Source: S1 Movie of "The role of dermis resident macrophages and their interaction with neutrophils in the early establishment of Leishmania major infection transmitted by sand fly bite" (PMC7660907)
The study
The authors let sand flies (Phlebotomus duboscqi) infected with the parasite Leishmania major bite the ears of mice, then use flow cytometry and intravital microscopy to study which skin phagocytes meet the parasites in the first hours and days.

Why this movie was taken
It is part of the basic description of a natural transmission site soon after the bite, about 1-2 h post-bite. The upper dermis of the ear of a living, anaesthetised LysM-GFP mouse is imaged by confocal microscopy. Green: neutrophils (LysM-GFP). White/grey: dermal tissue-resident macrophages (TRMs), labelled with injected Manocept, which binds the mannose receptor. Red: RFP-expressing L. major (Ryan strain). Blue: blood vessels (anti-CD31). Single panel. The methods give z stacks of 6-8 planes, 3-5 µm each, every 45 s. The printed clock runs from 0 to about 57 min; it counts from the start of imaging, not from the bite. Scale bar 100 µm.

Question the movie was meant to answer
How do neutrophils, dermal TRMs and parasites behave in the skin at the bite site during this period, and where are the parasites relative to the two cell types?

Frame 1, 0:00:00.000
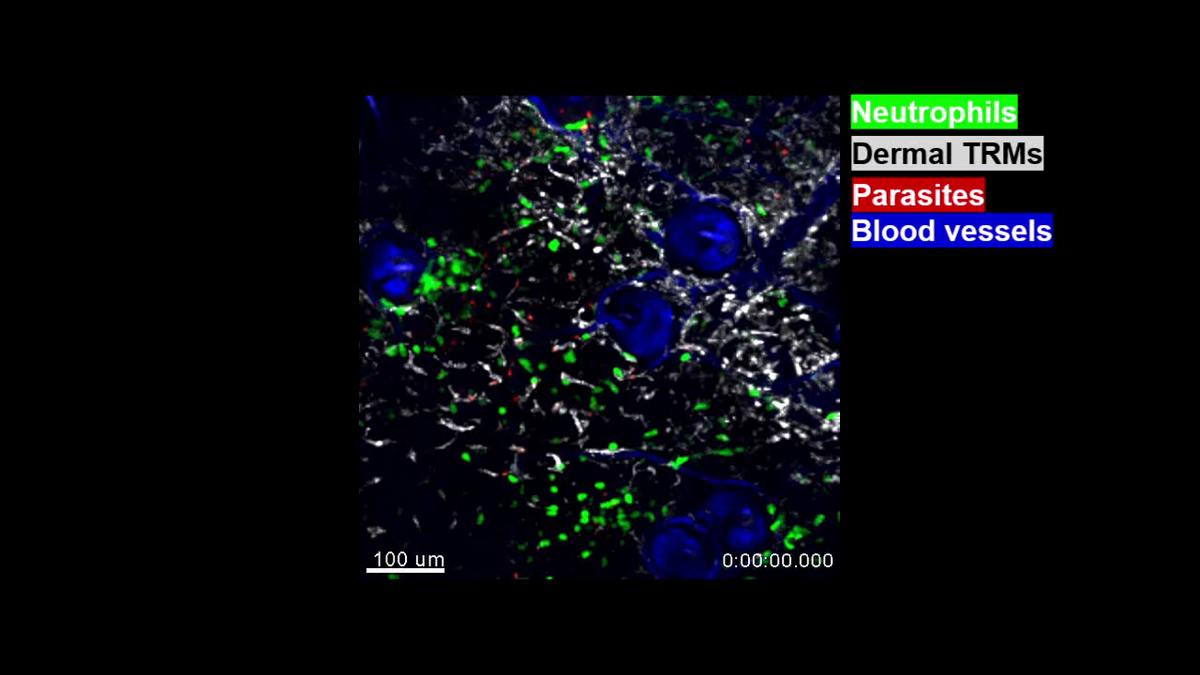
The skin here is about an hour or two into responding to both a wound and an infection. A feeding sand fly lacerates dermal capillaries and regurgitates *Leishmania* promastigotes, which need to enter a phagocyte to survive. Two phagocytes can meet them: mannose-receptor-positive resident macrophages (TRMs), already in place, and neutrophils, which other work shows leave the blood and swarm toward tissue damage, saliva and microbes. The movie tests which of them the parasites associate with, and how each behaves.

Neutrophil recruitment is already well under way: many compact LysM-GFP-bright cells lie outside CD31-labelled vessels, packed into a cluster beside one of the large rounded structures (probably a hair follicle, where the signal may be partly autofluorescence) and spread more loosely elsewhere. The TRMs form a network of elongated, branched cells, dense in some regions and sparser around many of the parasites. The parasites are scattered singly or in small groups, many between the neutrophil cluster and the neighbouring follicle, so the inoculum is dispersed rather than held in one pool. Several RFP spots overlie or touch TRM bodies and processes, while much of the neutrophil cluster contains no obvious parasite. In a projected stack, overlap suggests contact or uptake but cannot prove it, and motility cannot be judged yet.

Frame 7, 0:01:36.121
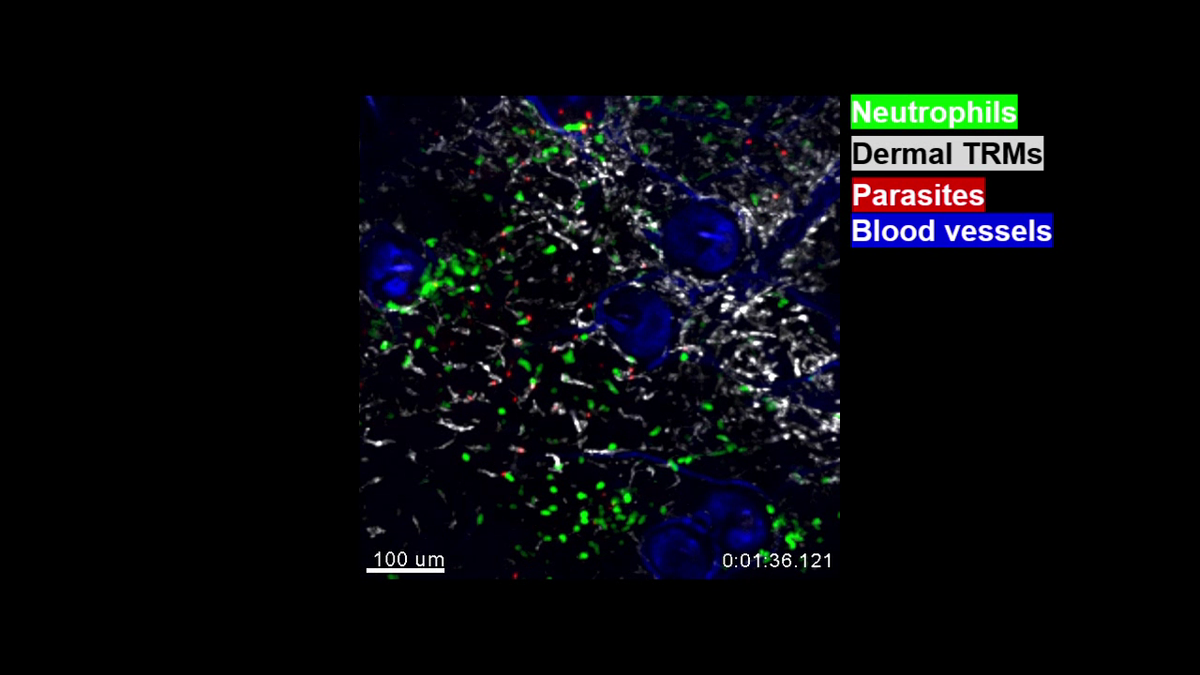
The two phagocytes are already behaving differently. Neutrophils crawl and change shape: a rounded cell in the gap left of the follicles shifts several micrometres and flattens, and the cluster beside the left follicle rearranges without dispersing. Two cells meet parasites. One has crawled along a TRM process, between the cluster and the TRM-rich tissue, and now lies against a parasite held on that process. Another, just above the group of rounded neutrophils, was separate from a parasite at the tip of a TRM at 0:00 and now presses its leading end onto it. That fits amoeboid, actin-driven interstitial migration, possibly guided by cues at the parasite, though 96 seconds is short for judging direction. The TRMs hold their positions, as expected of sessile cells that sample what comes within reach.

Parasite signal strengthens at many sites in one step before 0:48, while identifiable spots mostly stay put. A shift in focus or tissue depth explains this better than new arrivals, and replication is far too slow. One spot now overlaps the neutrophil cluster, which suggests contact or uptake, but a parasite lying above or below would look the same.

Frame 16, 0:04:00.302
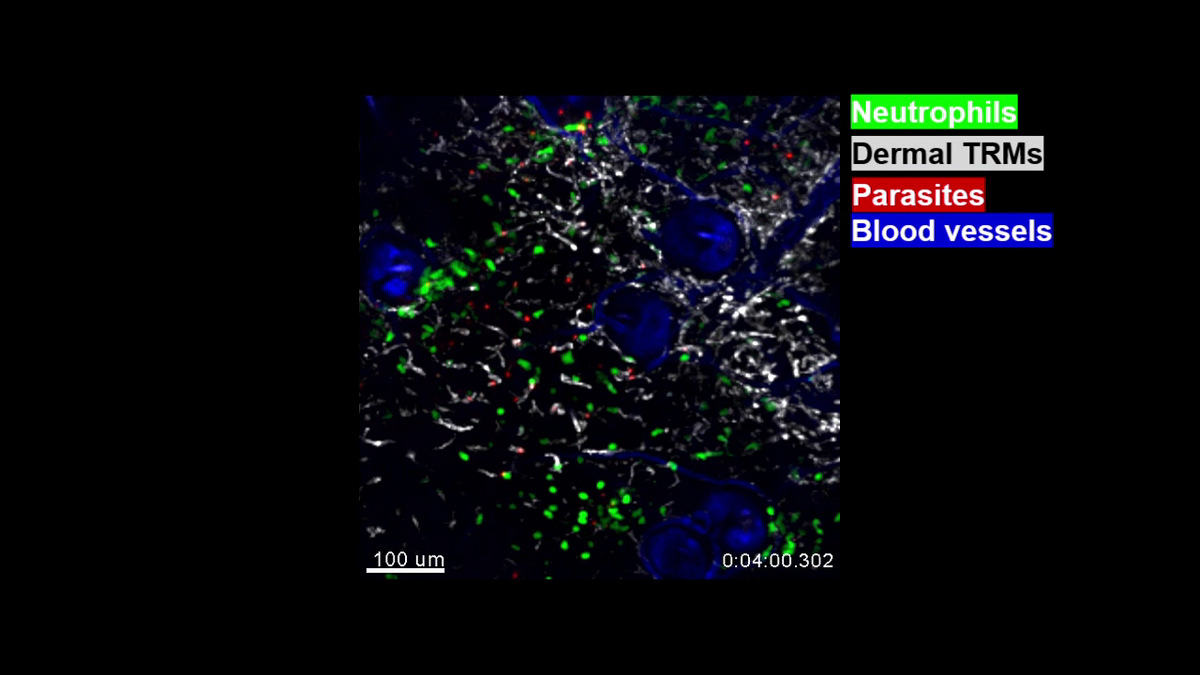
Neutrophils are patrolling the tissue and touching parasites, and contact ends in different ways. Between the left follicle and its central neighbour, a neutrophil beside a parasite overlaps it at about 2:24 and by 3:12 lies on the other side. At 4:00 it is clearly separate, having travelled some 15-20 µm in 2.4 minutes, while the parasite stays put. The neutrophil on the TRM-process parasite does the same: it overlaps the parasite at 2:24, is on its far side by 3:12 and is moving off at 4:00. Either cell may have touched and released its parasite or passed above or below it, so momentary overlap in this projection is not evidence of uptake.

The neutrophil above the rounded group behaves differently. It overlaps its parasite increasingly from 1:36 and shortens from an elongated to a compact shape by 4:00, with the parasite still at its edge. That fits a migrating cell halting to adhere or engulf.

In the follicle-side cluster, the overlapped parasite shifts by several micrometres inside neutrophil signal as the cells rearrange, whereas parasites outside it barely move. It may be pushed or carried. TRMs keep their positions, with several parasites still against them.

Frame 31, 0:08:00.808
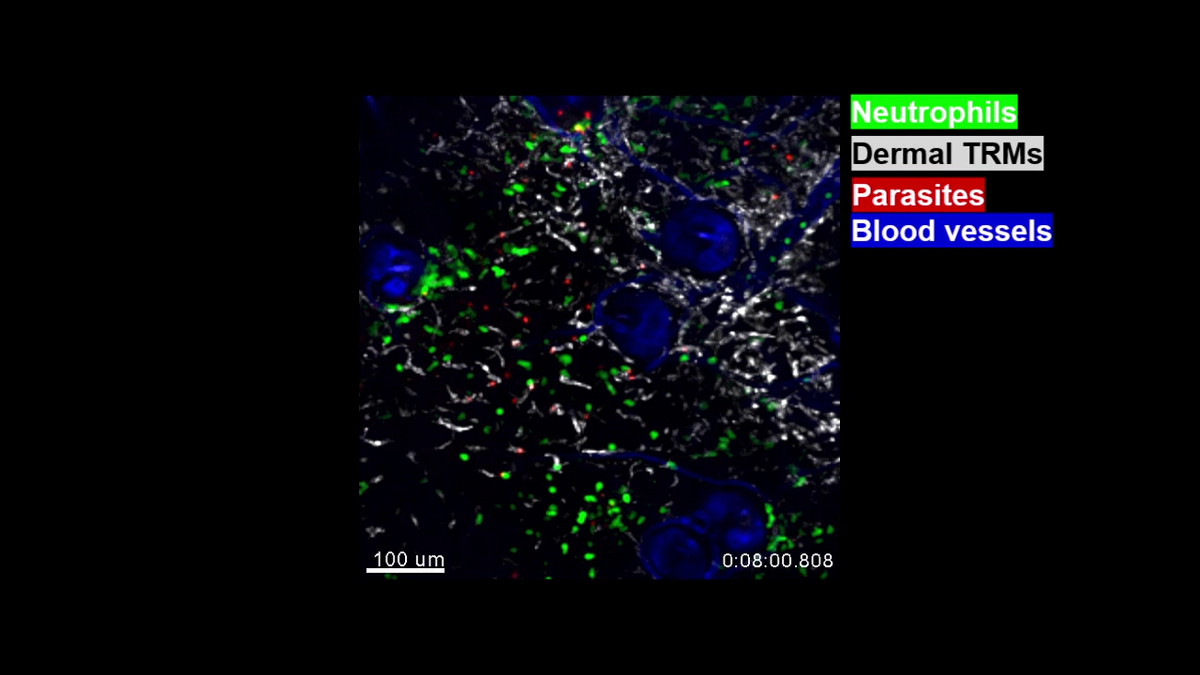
Neutrophils keep scanning without all moving the same way. Left of the dense TRM patch, one neutrophil reaches an isolated parasite by about 5:36 and overlaps it at 6:24-7:12. By 8:00 the parasite shows alone again, still in place, with dimmer neutrophil signal beside it. This further touch-and-leave episode fits brief contact without capture, though passage at another depth remains possible.

The parasite in the follicle-side cluster behaves differently. It stays overlapped by neutrophil signal and travels about 10 µm to the cluster's lower edge by 8:00, while parasites elsewhere keep their places. Movement inside the neutrophil mass makes carriage by a neutrophil more plausible, though pushing or the parasite's own motility could do the same. Of two neutrophils outside this cluster, one creeps roughly 20 µm toward it while the other hardly advances, so any chemoattractant pull on them is weak or uneven.

At 8:00, four small, round LysM-GFP cells lie in a row along the broad CD31-positive vessel, where none was visible 48 seconds before. They are probably intravascular and moving fast; adhesion or exit is not shown. TRMs stay put, with parasites still against them.

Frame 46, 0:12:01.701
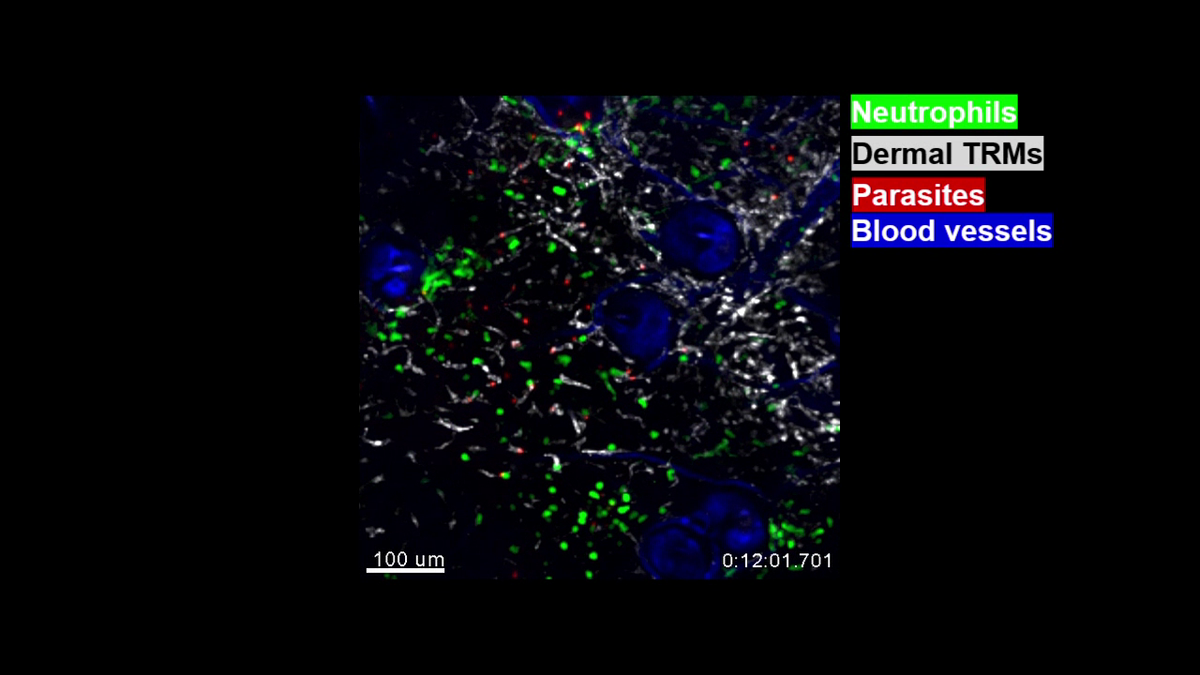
Neutrophils now fall into two behaviours: some migrate fast, others stay rounded and almost still. Near the left follicle, one neutrophil drifts, then speeds up and merges with the cluster by about 11:13, travelling roughly 30 µm. Its neighbour creeps a little and stalls beside a TRM-borne parasite instead of joining. A third crosses about 55 µm of the TRM-rich tissue above before slowing. Recruitment is therefore local and selective, probably reflecting competing cues or different activation states. Most rounded neutrophils below the thin vessel hold position, as do several among the parasites of the central gap. One compact cell there stays pressed to a parasite on a TRM, and another stays on the parasite just above the rounded group, as they have for most of the recording so far.

The parasite at the cluster's lower edge now stays still and overlapped while neutrophils move around it. Most other parasites, including those against TRMs, also stay put, so they are either held by cells or confined by matrix.

The round LysM-GFP cells over the broad vessel are gone by 8:49, and a few others appear around 10:25. Such turnover within 48 seconds fits cells passing through the vessel better than stable arrest; exit was not seen. TRMs remain sessile.

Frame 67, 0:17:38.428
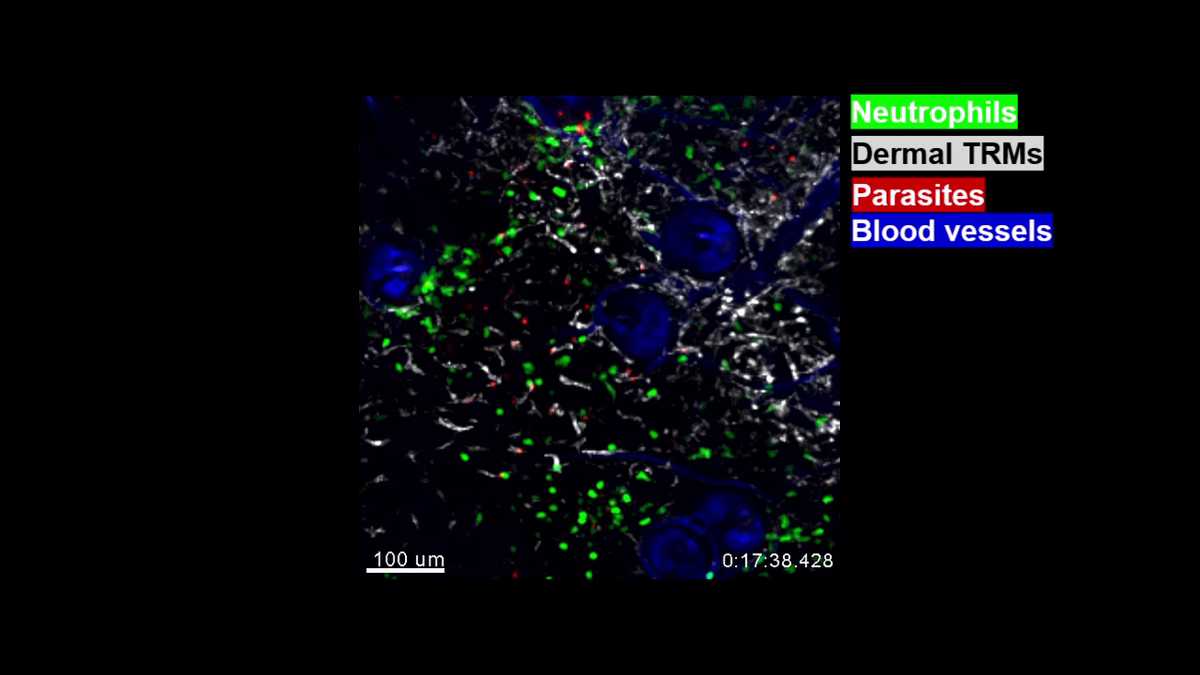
Neutrophils are gathering around the parasite on the TRM process, between the follicle-side cluster and the TRM-rich tissue above, which one neutrophil had already crossed and left some 10 minutes earlier. A nearby neutrophil crawls about 15-20 µm and overlaps this parasite by 13:38. Neutrophil signal then stays on or against it through 17:38, while more cells line up between it and the cluster, which reaches toward it before partly breaking up again. This outlasts the earlier touch-and-leave episodes, so sustained engagement or an uptake attempt is more plausible, perhaps with relayed attractants such as LTB4, which amplifies swarms elsewhere (PMC7372224), calling in neighbours. Because the parasite keeps its place on the TRM process, the TRM may already hold it, with the neutrophils only probing.

The parasite in the cluster does not keep its place: after resting at the lower edge it travels back up about 12 µm from 12:50, always inside neutrophil signal. That contrast makes a neutrophil passenger plausible there.

Neutrophils also build up around the parasite group by the uppermost follicle, but overlap there comes and goes. Recruitment stays local: many rounded neutrophils below the thin vessel barely move, and parasites in the central gap attract no swarm. TRMs remain sessile.

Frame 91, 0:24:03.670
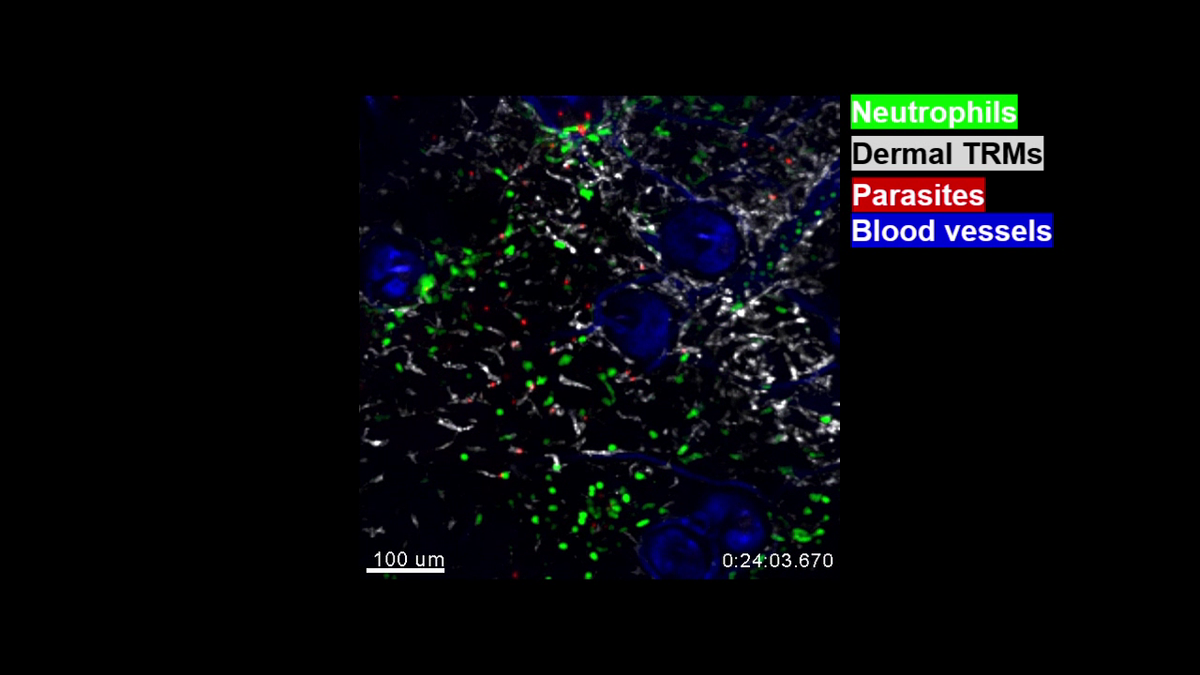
Neutrophil aggregation is shifting between sites. Beside the left follicle, the cluster thins to a compact core with scattered cells around it, while at the uppermost follicle neutrophils become elongated and pack around the parasite group. This fits local swarming, with attractant signals waning at one site and strengthening at the other, but no cell is seen travelling between them.

At the parasite on the TRM process, neutrophils remain in contact through about 22:27. By 24:03 the parasite is plainly visible at its original place, with neutrophils alongside and below it. Even prolonged contact has not visibly dragged it away, so a TRM or matrix may be holding it; uptake by a stationary neutrophil is not excluded.

One neutrophil above crawls some 35 µm into the TRM network, then stalls without an obvious parasite. Small round LysM-GFP cells again line the broad vessel, suggesting recurrent intravascular traffic, though exit is not visible. TRMs and most parasites remain fixed.

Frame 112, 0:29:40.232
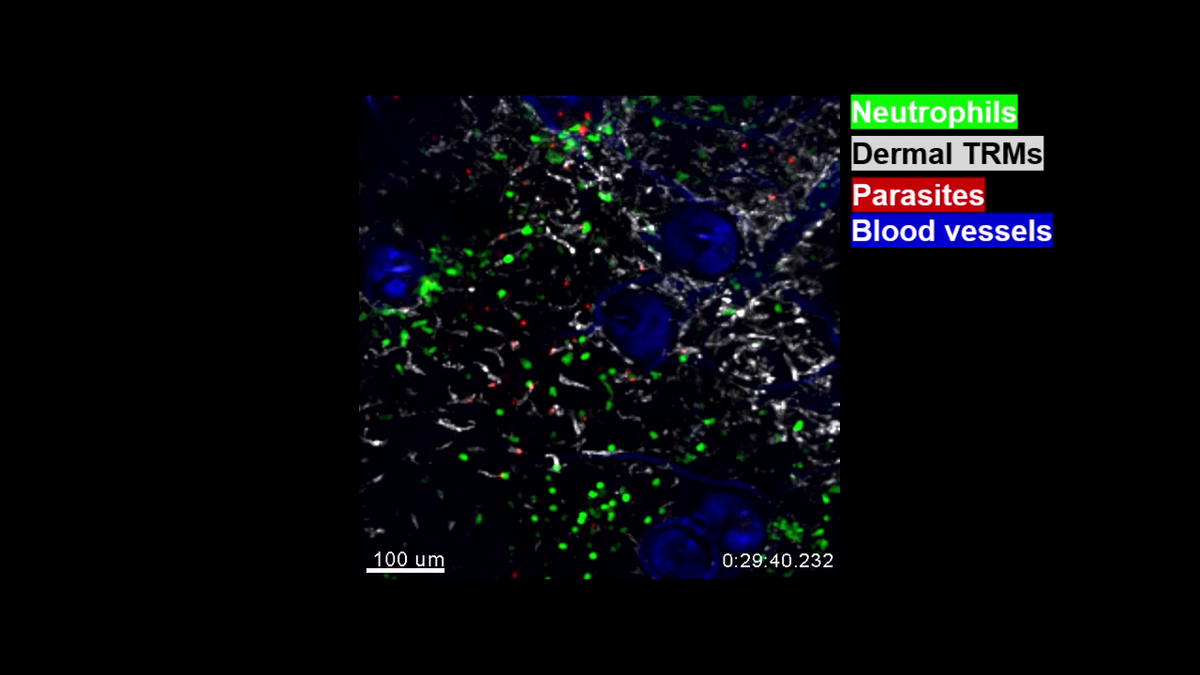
Neutrophils are letting go of some parasites and engaging others, while most parasites stay where they are. The neutrophil beside the parasite on the TRM process moves off and rejoins that process farther along, leaving the parasite exposed and in place. This weakens the case that this neutrophil had engulfed it, and fits a parasite already held by the TRM or matrix. Deeper in the TRM network, a different neutrophil, which had lain along a bright TRM, leaves it after about 27:16, crawls some 35-40 µm and overlaps a TRM-associated parasite by 29:40. One late overlap cannot show uptake. The neutrophil that had stalled higher up meanwhile moves on about 30 µm without reaching an obvious parasite, so its pause was temporary.

At the uppermost follicle, neutrophils pack most densely at about 25:40, then round up and spread, exposing more of the parasite group, so this swarm is loosening, probably as local attractants fade. In the left-follicle core, the overlapped parasite dips and climbs by 10-15 µm inside neutrophil signal, again unlike the fixed parasites outside. Beside the lower-right follicles, a loose neutrophil cluster persists without an obvious parasite.

Round cells appear over the broad vessel in some scans, as at 28:04, and are scarce in the next, consistent with intermittent traffic. TRMs remain sessile.

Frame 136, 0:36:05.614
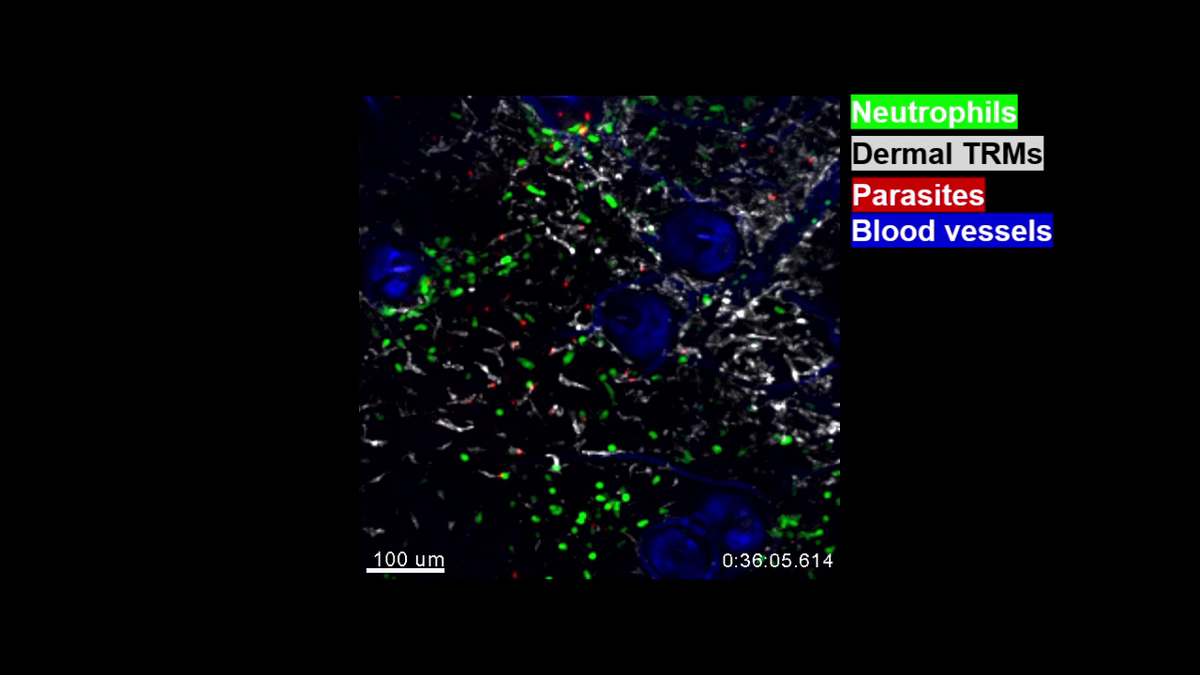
Neutrophils keep visiting parasites and moving on, while the parasites stay put. The neutrophil that left the parasite on the TRM process crawls on for another 50 µm or so, into the TRM network toward the uppermost follicle, at about 8 µm/min, and is stretched out by 36:05. Its former parasite remains exposed and in place, a further argument against uptake by that cell. The neutrophil on the deeper TRM-associated parasite stays against it through about 34:29. By 36:05 the parasite is uncovered and a dimmer neutrophil, probably the same cell, lies just beyond it. Several minutes of contact again left the parasite undisplaced, consistent with a TRM or matrix holding it.

The left-follicle cluster spreads into a loose trail toward the TRM-rich tissue, as expected if attractants are fading, but a narrow core still overlaps its parasite, which for the moment barely moves. Neutrophils at the uppermost follicle also spread, although one parasite there, nearly free of neutrophil signal at 33:41, coincides strongly with it by 36:05, so uptake is possible.

Rows of round LysM-GFP cells appear over the broad vessel at 32:05 and 35:18 and are largely replaced by the next scan, as fast intravascular traffic would look. TRMs remain sessile.

